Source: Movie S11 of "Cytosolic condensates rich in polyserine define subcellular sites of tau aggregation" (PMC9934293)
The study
The authors use HEK293 tau biosensor cells, which express fluorescently tagged tau repeat domain (K18, P301S mutation), and add tau seeds from the brains of tau transgenic mice. They ask how tau aggregates relate to SRRM2 and PNN, two proteins normally found in nuclear speckles, and to their serine-rich regions.

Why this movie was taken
It follows live cells transfected with a Halo-tagged C-terminal fragment of SRRM2 (SRRM2_Frag2-Halo, amino acids 2458 to 2752, containing two polyserine stretches) and lipofected with clarified tau brain homogenate. Green is tau-YFP; magenta is the Halo-tagged fragment (the movie legend calls it red); blue is Hoechst, marking DNA. Not every cell need express the fragment, as it was introduced by transfection. Single merged panel, one frame every 15 min; the printed clock (h:min since imaging began) runs from 03:45 to 23:30. Scale bar 10 µm.

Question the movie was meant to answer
Where and when do tau-YFP and the Halo-tagged fragment each appear in the cells over time, and how do their positions relate?

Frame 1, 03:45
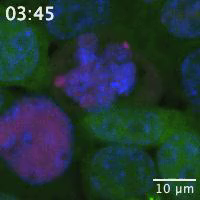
These HEK293 cells express the tau repeat domain with the aggregation-promoting P301S mutation, fused to YFP. The soluble protein spreads through the cell until a lipofected brain-derived seed templates its conversion into aggregates, which concentrate YFP into bright inclusions. Full-length SRRM2 normally sits in nuclear speckles, condensates rich in splicing factors. The Halo-tagged fragment keeps only a C-terminal piece with two polyserine stretches, so the experiment can ask whether that piece accumulates where tau aggregates, and which of them appears there first.

At 03:45 tau is still mostly soluble: its YFP is diffuse in cytoplasm and nuclei, at levels that differ between cells. One small bright tau spot at the lower edge of the field may be an early aggregate or lie in a cell mostly out of view. Two cells clearly express the fragment. In one, it fills a large, rounded nucleus, sparing some patches. In its neighbour, whose nucleus is deeply lobed, the fragment is fainter within the nucleus but concentrates in two small foci at the edge of the DNA, probably in cytoplasm. Neither focus carries an obvious tau-YFP signal, so the fragment seems able to assemble before visible tau aggregation here. The lobed nucleus could reflect stress or abnormal division; one frame cannot say.

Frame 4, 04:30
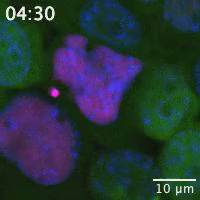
The cell with the lobed nucleus is moving the SRRM2 fragment into its nucleus while keeping some in a cytoplasmic assembly. Over 45 minutes its nuclear fragment signal climbs steadily and the faint cytoplasmic haze around it disappears, whereas the neighbouring expressing nucleus does not brighten. Net import therefore probably contributes, although new synthesis could add to it. The DNA also looks less clumped and its lobes merge into a smoother outline, which favours the earlier idea of an abnormal division, with the nucleus re-forming afterwards. In other dividing cells, speckle proteins gather in cytoplasmic granules and return to the nucleus after mitosis; this focus could be such a granule that persisted.

The larger focus is now clearly separate from the DNA, compact and much brighter, so it is probably concentrating fragment, though a focus shift could contribute. The smaller one fades from view by 04:30, having dissolved, merged or left the focal plane. Tau-YFP remains diffuse here, with no distinct accumulation at the focus.

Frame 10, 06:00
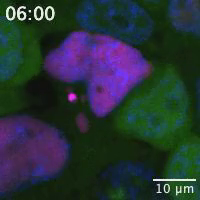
The SRRM2 fragment now occupies two lasting compartments in this cell: a dilute nuclear pool and a dense cytoplasmic assembly. The roughly 2 µm focus stays compact and bright for 90 minutes while the nucleus reshapes beside it, so it is a persistent assembly, neither dissolving nor returning to the nucleus. Tau-YFP still shows no clear enrichment there, so visible tau aggregation does not seem necessary to maintain it.

A second, dimmer body appears beside the focus by 04:45, becomes oval and drifts away from the main nucleus. Its fragment signal is nearer that of the nucleus than of the focus, but it shows no Hoechst signal beyond that of the DNA-free focus, whereas the nucleus beside it is strongly labelled. It is therefore more likely a looser, DNA-free assembly than a micronucleus, unless it encloses too little DNA to detect.

The nuclear lobes continue to merge, and a small hole poor in both fragment and DNA emerges, perhaps a nucleolus or a membrane infolding. The nuclear fragment remains largely diffuse, without obvious speckles.

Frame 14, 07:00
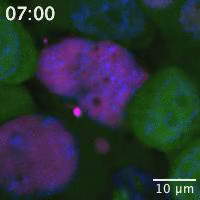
The lobed nucleus is still rounding up and rebuilding its interior, while the cytoplasmic SRRM2 assembly stays as it was. The notch between its lobes fills in. The hole poor in DNA and fragment persists and widens slightly, and smaller ones appear elsewhere in the nucleus. Several lasting holes fit nucleoli re-forming after division better than a single membrane fold, though no nucleolar marker confirms this. The nuclear fragment signal no longer climbs and looks slightly weaker, perhaps because import has levelled off while the nucleus spreads or shifts in focus.

The dense focus remains compact and near the nucleus. The dimmer body travels on its own, ending about 10 µm from the focus, so the two are not physically coupled. A faint fragment spot also appears on the opposite side of the nucleus by 06:15 and separates from it.

Tau-YFP stays diffuse around these assemblies. The tau accumulation at the lower edge persists in a cell without visible fragment, so the two proteins' assemblies remain in different cells.

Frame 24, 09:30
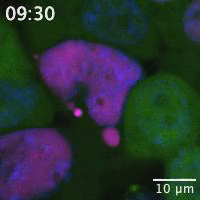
The dense cytoplasmic SRRM2 assembly may be starting to take up tau, but the evidence is still close to noise. It was essentially pure fragment at 07:00. From 08:30 its YFP above the surrounding cytoplasm averages less than twice the earlier level, and this overlaps single earlier readings. A pale patch at one edge by 09:30 is only a few pixels wide, so it needs to persist. If it does, fragment came first in this focus, by hours. One or two dimmer fragment spots stay beside it, perhaps smaller assemblies that have not fused.

The nucleus did not keep rounding up, contrary to my last note. It extends a blunt lobe until about 09:00, then retracts it within 30 minutes, leaving the notch open, probably through cytoskeletal forces. The separate body enlarges and comes to exceed the nuclear fragment signal, so it is concentrating fragment while still showing almost no Hoechst, which fits a growing assembly better than a micronucleus. It moves back with the lobe, ending against its tip, which suggests a tether or shared forces.

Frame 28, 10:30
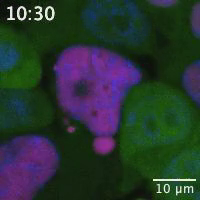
The dense SRRM2 assembly is dimming, probably because it is leaving the focal plane, while tau may be building up in it. The focus looks paler overall at 10:00, not only at one edge. Its fragment signal then falls by more than half by 10:30, and its faint tau-YFP falls too, which points to focus drift. YFP per unit of fragment nonetheless stays two to three times its level before 08:15. This is modest support for tau joining a pre-existing fragment focus, because loss of fragment alone would not hold the ratio up as the YFP fell. A dimmer companion travels with the focus without fusing.

The nuclear lobes close around the notch by 10:15, enclosing a patch with roughly cytoplasmic YFP. This is probably a cytoplasm-filled channel or infolding, unlike the darker nucleolus-like holes. The nucleus then tapers toward the separate body, which follows the tip and broadens. Their shared movement strengthens the case for a tether; the body shows no tau enrichment and no clear DNA.

The tau aggregate in the fragment-negative cell brightens at 09:45, then largely leaves view.

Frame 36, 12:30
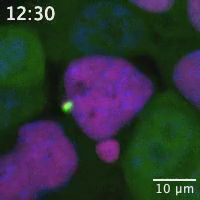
Tau is now clearly aggregating at the cytoplasmic SRRM2 assembly. At 10:45 two dim fragment spots are visible and one already carries a distinct tau-YFP signal; by 11:00 the two labels are comparable there. Tau signal then climbs steeply until it dominates a body about 3 µm long at 12:30. The fragment focus was visible more than six hours before tau was unmistakable in it. Once nucleated, tau probably grows by templating soluble tau-YFP onto itself. A seed captured there could start this: in related cells, labelled tau seeds gather in SRRM2-positive cytoplasmic assemblies before aggregates grow from them (PMC12926022).

Fragment signal recovers from 11:15 and is strong at 11:45, so the earlier dimming was at least partly focus drift rather than true loss. The proteins lie side by side then, which could mean adjoining domains or movement between exposures. Pale overlap at 12:15 and 12:30 suggests some fragment remains.

The aggregate slides along the nuclear edge as the nucleus rounds. The fragment-rich separate body still gains no tau, so concentrated fragment alone is not sufficient.

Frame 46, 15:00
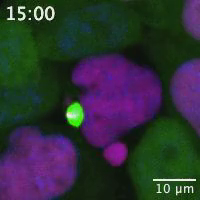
Tau is growing from the mixed assembly into a large cytoplasmic inclusion, keeping SRRM2 fragment inside and draining the cell's soluble tau. The tau-YFP body lengthens from about 3 to nearly 6 µm and quadruples in area, fastest before about 14:15, although its very bright signal may exaggerate its size. Over the same time diffuse YFP in this cell's nucleus falls by about 40%, whereas neighbouring nuclei keep theirs. Bleaching would dim all cells, so soluble tau is probably leaving the nucleus and being templated onto the inclusion. The separate fragment-rich body loses diffuse YFP in step with the nucleus, so its soluble tau is also free to exchange; it forms no aggregate.

Fragment overlaps tau in a patch that persists and becomes more distinct, so tau has not displaced it and more fragment may be joining. The patch stays toward the side away from the nucleus. Growth from the original fragment focus was therefore probably lopsided, though one focal plane cannot show the full arrangement. A faint fragment spot beside the inclusion still shows no clear tau.

The large nuclear hole opens at the nuclear edge by 13:45, and a deep notch lies there at 15:00, strengthening the infolding interpretation. The inclusion abuts the nucleus nearby, but this notch opened and closed before tau aggregated.

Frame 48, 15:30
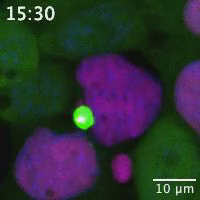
The tau inclusion is now rounding up rather than lengthening, with the SRRM2 fragment held inside it. The tau-YFP body goes from about 4 by 6 µm to nearly 5 by 5.5 µm, so its area in this plane barely grows. Growth may be slowing as soluble tau-YFP runs down, or the inclusion may have turned; its very bright signal hides any further packing.

The fragment patch, which reached the outer edge at 15:00, is more compact and bordered by tau on all sides by 15:30. Tau may have grown around it, or rotation may have changed the view, so my lopsided-growth reading is less secure. The faint neighbouring fragment spot still lacks clear tau.

The nuclear notch, open at 15:15, largely fills in by 15:30 with the inclusion still pressed against the nucleus, so the inclusion is not holding it open. The tau-free body elongates and separates from the nucleus by 15:15, which weakens the case for a short tether.

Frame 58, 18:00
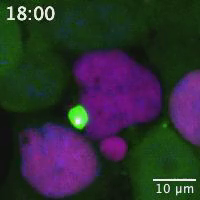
The tau inclusion has stopped growing visibly but still holds its SRRM2 fragment. Its tau-YFP body stays near 4.5 by 5.5 µm for two and a half hours, after doubling in length between 12:30 and 15:00. Diffuse YFP in this cell's nucleus levels off near the field's darkest regions, at less than half its value before aggregation, while neighbouring nuclei are unchanged. The cell was not simply a low expresser, since it once matched those neighbours. Its soluble tau has run low, which probably explains the plateau. The fragment patch sits on the side away from the nucleus at 16:15 and at one end by 18:00. The inclusion probably turns as a unit, which supports rotation over tau overgrowth in my last note.

The tau-free body rounds up and returns beside the nucleus by 16:45, and stays there. The neighbouring fragment-positive nucleus pushes out a large lobe and retracts it by 18:00 with no visible inclusion, so such reshaping does not require one.

A small tau spot appears by 17:15 and persists where a tau-rich, fragment-negative cell meets two fragment-positive ones. It may be a new aggregate without visible fragment, but which cell holds it is unclear.

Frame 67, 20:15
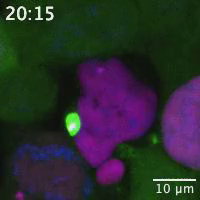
The neighbouring fragment-positive cell appears to enter mitosis, releasing SRRM2 fragment from its nucleus. Its nucleus rounds by 19:15 and develops deep clefts by 19:30. By 20:15 its DNA forms a clumpy ring, while dim fragment and YFP mix inside and beyond it, as expected after nuclear envelope breakdown; nuclear rupture in a dying cell is an alternative. A compact, fragment-rich, tau-poor focus lies outside the DNA ring. A fainter fragment spot is already visible near there at 19:45 and 20:00, while fragment still fills the nucleus, so this focus may predate envelope breakdown. It gives only weak support to my early idea that the first cell's focus began as a mitotic granule; a cytoplasmic speckle formed outside mitosis is also possible.

The tau inclusion keeps its fragment patch at the same end, so it is not turning appreciably in this plane. It narrows from about 4.5 to 3.5 µm, mostly after 20:00; squeezing, tilting or focus drift could explain this better than disassembly, especially as soluble YFP in the nucleus does not recover.

The small tau spot persists and becomes irregular in the cleft between the fragment-negative cell and its fragment-positive neighbours. A granular YFP patch also gathers beside the tau-free body from about 19:30. Neither shows visible fragment, but neither can be assigned to one cell.

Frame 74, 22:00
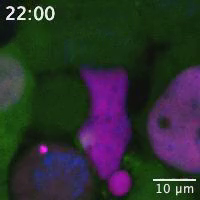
The tau inclusion is probably being carried above or below the nucleus rather than dissolving. It stays compact and bright until 20:45, then by 21:15 blurs and overlaps the nuclear edge, leaving only a pale haze over the nucleus by 21:45. Diffuse YFP in the nucleus stays low, whereas release of soluble tau would probably raise it, although partial disassembly cannot be excluded. The nucleus meanwhile narrows and lengthens, probably squeezed between neighbours, so its reshaping may have displaced the inclusion. This also favours tilting or focus drift for the earlier narrowing. The separate fragment-rich body rounds up, still without tau. As the fragment-negative, tau-rich cell draws back, the small tau spot and granular patch stay behind in the YFP-poor gap, so they may not belong to it.

The neighbouring cell rounds and keeps rearranging its clumped DNA, which favours mitosis over nuclear rupture. It forms no clear metaphase plate or separated chromosome sets in 105 minutes, suggesting a delayed or abnormal division. While most fragment stays dispersed, a compact, tau-poor focus is bright beside the DNA at 21:45 and 22:00, with only a faint patch there at 21:30. It may be assembling during mitosis, as a mitotic granule would, or an older focus may have moved into the plane.

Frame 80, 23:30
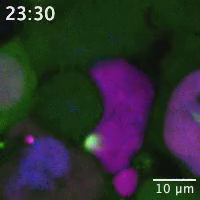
The neighbouring cell is leaving mitosis and re-importing SRRM2 fragment into its nucleus. Its clumped DNA draws into one smoother, lobed mass. Fragment is still depleted over the DNA at 22:30, evens out by 22:45 to 23:00, and by 23:30 clearly exceeds the cytoplasm, probably inside a re-formed envelope. No chromosome separation was seen, so mitotic slippage is possible, although a daughter could lie out of view. The fragment focus persists outside the nucleus with no clear tau, as in the first cell at 03:45. The resemblance fits a mitotic origin for such foci, but a focus that predated division would look the same.

In the first cell, tau-YFP re-emerges at the nuclear edge from 22:30 and becomes a compact, bright body by 23:30, while diffuse nuclear YFP stays low; this supports displacement out of plane over dissolution and regrowth. Its pale core fits retained fragment, but nuclear fragment overlaps it. The nucleus curves around a rounded neighbour, so crowding probably moved the inclusion.

A pale patch in the other fragment-positive nucleus, at the edge of view from 22:30 and brightest at 23:30, may be new tau. The separate fragment-rich body remains tau-free.

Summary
Soluble tau-YFP converts into a cytoplasmic inclusion at a pre-existing assembly of the SRRM2 fragment. At 03:45, tau is diffuse in the main cell, whose lobed nucleus is probably re-forming after an abnormal division. The fragment then fills the nucleus, while a compact cytoplasmic focus persists beside it. Tau in that focus is at best tentative at 08:30–10:30, distinct at 10:45–11:00 and dominant in a 3 µm body at 12:30. The inclusion lengthens to nearly 6 µm by 15:00 as diffuse YFP in the same cell's nucleus falls sharply and neighbouring nuclei keep theirs, so growth probably consumes soluble tau. It then plateaus, retaining a fragment patch at least through 20:15. The inclusion leaves focus around 21:15–21:45 and returns by 23:30, probably moved by a crowded, reshaping nucleus. A neighbouring cell enters probable mitosis around 19:30–20:15. By 23:30 its DNA is one lobed mass that has begun to reimport fragment, with a fragment focus outside it.

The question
Partly answered. In the one cell followed throughout, the fragment came first: nuclear and in cytoplasmic foci at 03:45, and in a bright, tau-poor focus at 07:00. Tau became distinct there more than six hours after the focus was first clear, and the fragment remained as a patch within the inclusion (15:00–20:15). The nuclear fragment pool stayed without clear tau inclusions, except for an unresolved patch in another nucleus at 22:30–23:30. A tau aggregate in a lower-edge cell (03:45–09:45) had no visible fragment, so visible fragment is probably not required; later small spots lie between cells and cannot be assigned. One example in one focal plane shows order and overlap, not cause. The study's companion movies agree: tau also grows from a pre-existing focus of 42 serines, but mostly beside rather than within G3BP1 assemblies. Later work reports that polyserine suffices to make an assembly a site of tau aggregation (PMC12926022).

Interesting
1. Cytoplasmic fragment foci may be leftover mitotic granules. Both cells with lobed DNA, at 03:45 and 23:30, have one outside the nucleus. Low to moderate confidence: the first division was not seen, and in the second cell a faint spot was present at 19:45–20:00, before the nucleus released its fragment. Such assemblies can also form independently of mitosis (PMC12934672). Test: synchronise cells, image focus formation through mitosis, and stain for endogenous speckle proteins.

2. The fragment-rich body beside the main nucleus stays free of tau aggregate while the nearby focus recruits tau. It has almost no Hoechst signal, so it is probably not an ordinary micronucleus. Its diffuse tau-YFP matches the nucleus and falls with it, so soluble tau reaches it. What it lacks may be a seed or the focus's denser packing. Moderate confidence that access of soluble tau is not the barrier; low for the cause. Test: add fluorescent seeds, label lamin, and compare fragment mobility by FRAP.

3. The inclusion stops enlarging after about 15:00 as the cell's diffuse tau runs low: nuclear YFP drops to less than half by 17:15, with no change in neighbours. Exhausted supply is the simplest explanation, though buried growing ends may contribute. Moderate confidence, because bright signal hides packing and only one plane is seen. Test: measure volume and soluble YFP in 3D, and induce more tau after the plateau.

